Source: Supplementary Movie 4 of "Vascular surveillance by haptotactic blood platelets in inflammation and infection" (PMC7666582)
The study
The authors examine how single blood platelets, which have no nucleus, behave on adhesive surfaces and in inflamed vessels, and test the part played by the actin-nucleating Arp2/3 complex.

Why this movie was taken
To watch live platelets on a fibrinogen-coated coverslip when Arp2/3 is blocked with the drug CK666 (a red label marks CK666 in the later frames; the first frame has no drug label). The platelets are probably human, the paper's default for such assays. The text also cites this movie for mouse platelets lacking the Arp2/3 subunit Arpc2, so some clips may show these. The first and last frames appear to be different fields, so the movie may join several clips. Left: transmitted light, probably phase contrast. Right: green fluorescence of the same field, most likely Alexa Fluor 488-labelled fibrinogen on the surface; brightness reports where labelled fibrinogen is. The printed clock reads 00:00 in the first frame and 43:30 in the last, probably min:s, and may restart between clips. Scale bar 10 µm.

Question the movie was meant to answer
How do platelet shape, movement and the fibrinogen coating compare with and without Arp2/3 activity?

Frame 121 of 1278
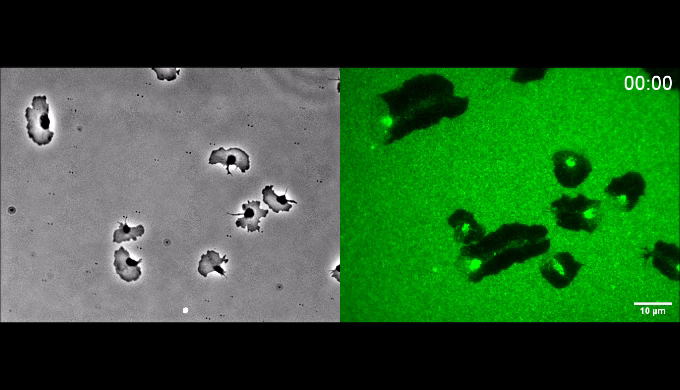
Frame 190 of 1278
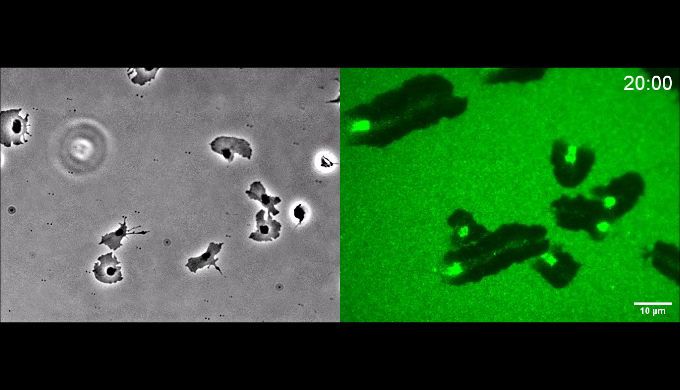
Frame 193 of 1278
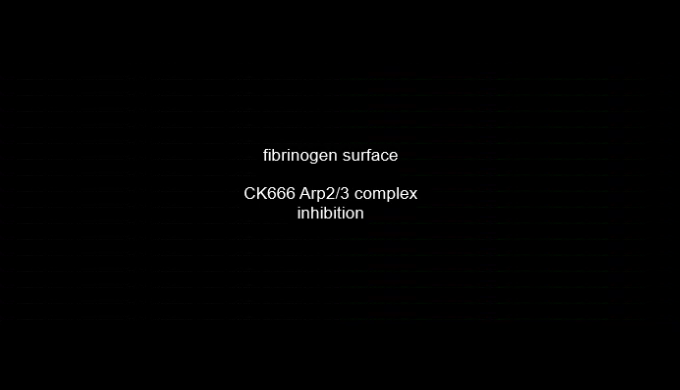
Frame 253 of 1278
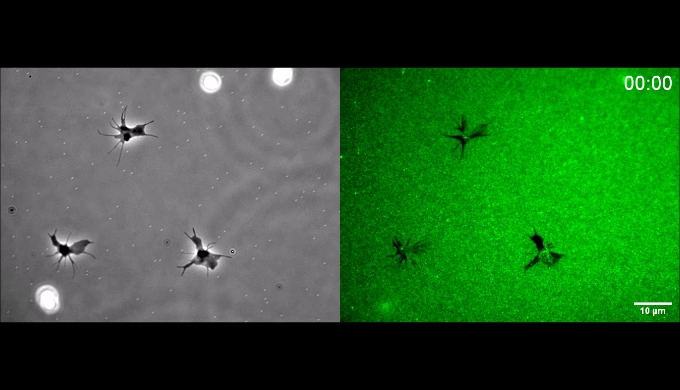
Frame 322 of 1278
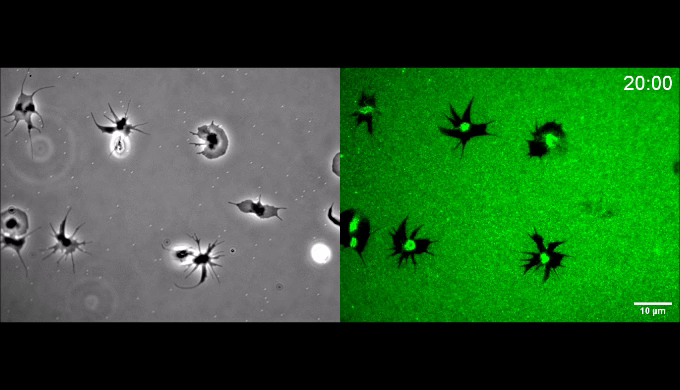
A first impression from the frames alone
A thin fibrinogen-positive line remains along the middle of the stripped tracks. The tracks are not evenly empty. A faint narrow line runs along the long axis of the CK689 tracks. In the last clip a similar line curves through the upper-right track toward the displaced clump. Its place suggests it marks the path of the dense cell centre, as if the clump sheds or smears fibrinogen or the cell leaves a ligand-coated membrane tether. It could also be coat that was never stripped because the left and right wings pull from either side. The notes treat the track simply as dark. A residual trail would be a record of the cell's path and possibly an adhesive cue for later cells. The line is seen; its origin is inference.

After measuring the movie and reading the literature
Crawling platelets leave a faint fibrinogen midline
In most of the cleared tracks measured in one movie, crawling platelets leave a faint, lasting fibrinogen stripe near the middle; whether it is coating they failed to strip or material they dropped cannot be told from the movie.

The cause of this line is untested. The bright clump hides the coat under the cell at the moment that matters, and a texture comparison had too few points. What follows separates what is seen from what is inferred.

Seen: platelets crawling on labelled fibrinogen leave dark tracks that are not evenly empty. Sampling each track at its geometric centre, the middle is brighter than both sides in most cross-sections in 7 of 9 tracks of Movie 4, one of them marginal; two tracks, B and D, fail. The line is faint: 4-18% of the way from floor to coat by that measure. My first figure of 27-30% for two tracks came from picking the brightest point and leans high. In both cells tested the line lies under the path of the clump. It is seen once the clump has moved on and then stays.

Seen, with exceptions: both sides of the path usually darken before the clump arrives, at 38 of 50 points on four cells, but only 3 of 8 in T1; the middle darkens early at 5 of 50. Clump glow could mask some early loss in the middle, and many points in the last clip come after the drug.

Inferred: the wings strip the coat and the zone under the body is stripped less, so part of the coat survives. Support comes from Fig. 2g of the source paper, where about five tracks on a breakable RGD surface have a central band or patch, some nearly as bright as the coat. Other tracks in that panel have none, and the surface differs. Keratocytes pull hardest at their lateral rear edges, which is an analogy only. I put this reading at about 60%.

The main rival is shedding from the clump, about 27%. The fixed bright specks, the specks in Fig. 2b and the rear tail in Fig. 2a fit it. Both processes may act together.

Against generality: Movie 2's tracks look empty apart from specks, though its display clips low values, and one sharp turn left almost no line. The claim covers these nine tracks in one movie.

The source text I read does not mention the residue, but its Fig. 2g prints a stronger relative. The nearest opened paper is therefore the source itself; the addition is the count, persistence and timing on plain fibrinogen. TIRF under the body, or bleaching the clump before it moves, would tell spared coat from shed ligand.

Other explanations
1. Deposit: the clump sheds or smears fibrinogen, or a tether carries it, about 27%. For: the line lies under the clump path (2 of 2 cells), is seen only after the clump passes, and has fixed bright specks; Fig. 2a shows a rear tail and Fig. 2b midline specks. Against: smooth coat-like bands in Fig. 2g; no later build-up or decay. Not excluded.
2. Both in comparable amounts, about 10%.
3. Optical or display artefact, about 3%. For: faint, compressed video, missing in Movie 2. Against: lasts after the clump has left, follows a curved path, and falls off on shifted paths.

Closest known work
PMC7666582 (source, opened): nearest. Fig. 2g shows two dark lanes with a spared centre on fragile RGD. Left as new: the line on plain fibrinogen, its counts, its persistence and its order in time.
PMC6396918 (opened, passages): keratocytes have highest traction at lateral rear edges; no platelets and no ligand removal.
PMC8333341 (opened, passages): integrin force maps of human platelets on cRGD; no migration track in the passages read.
PMC13385270 (opened, passages): αIIbβ3-rich platelet tethers left under flow, nearly undetectable on fibrinogen; bears on the deposit rival.
PMC11473597 (search listing only): migrasome trails of other cells.
The 2017 Cell paper on migrating platelets was only seen as a citation, so earlier mention there is not ruled out.

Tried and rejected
Drift, halo and fading deposit (rejected). Brightest-point ridge picking: gave negative fractions at some points in the last clip and high fractions in CK689, replaced by geometric-centre sampling. Texture correlation: too few points. Cell C clump tracking failed. Movie 2 colour subtraction clips the floor, so its negative is weak. The last plot in a check failed and was redone in a check. My first draft's general claim that the wings strip first is narrowed to 38 of 50 points.

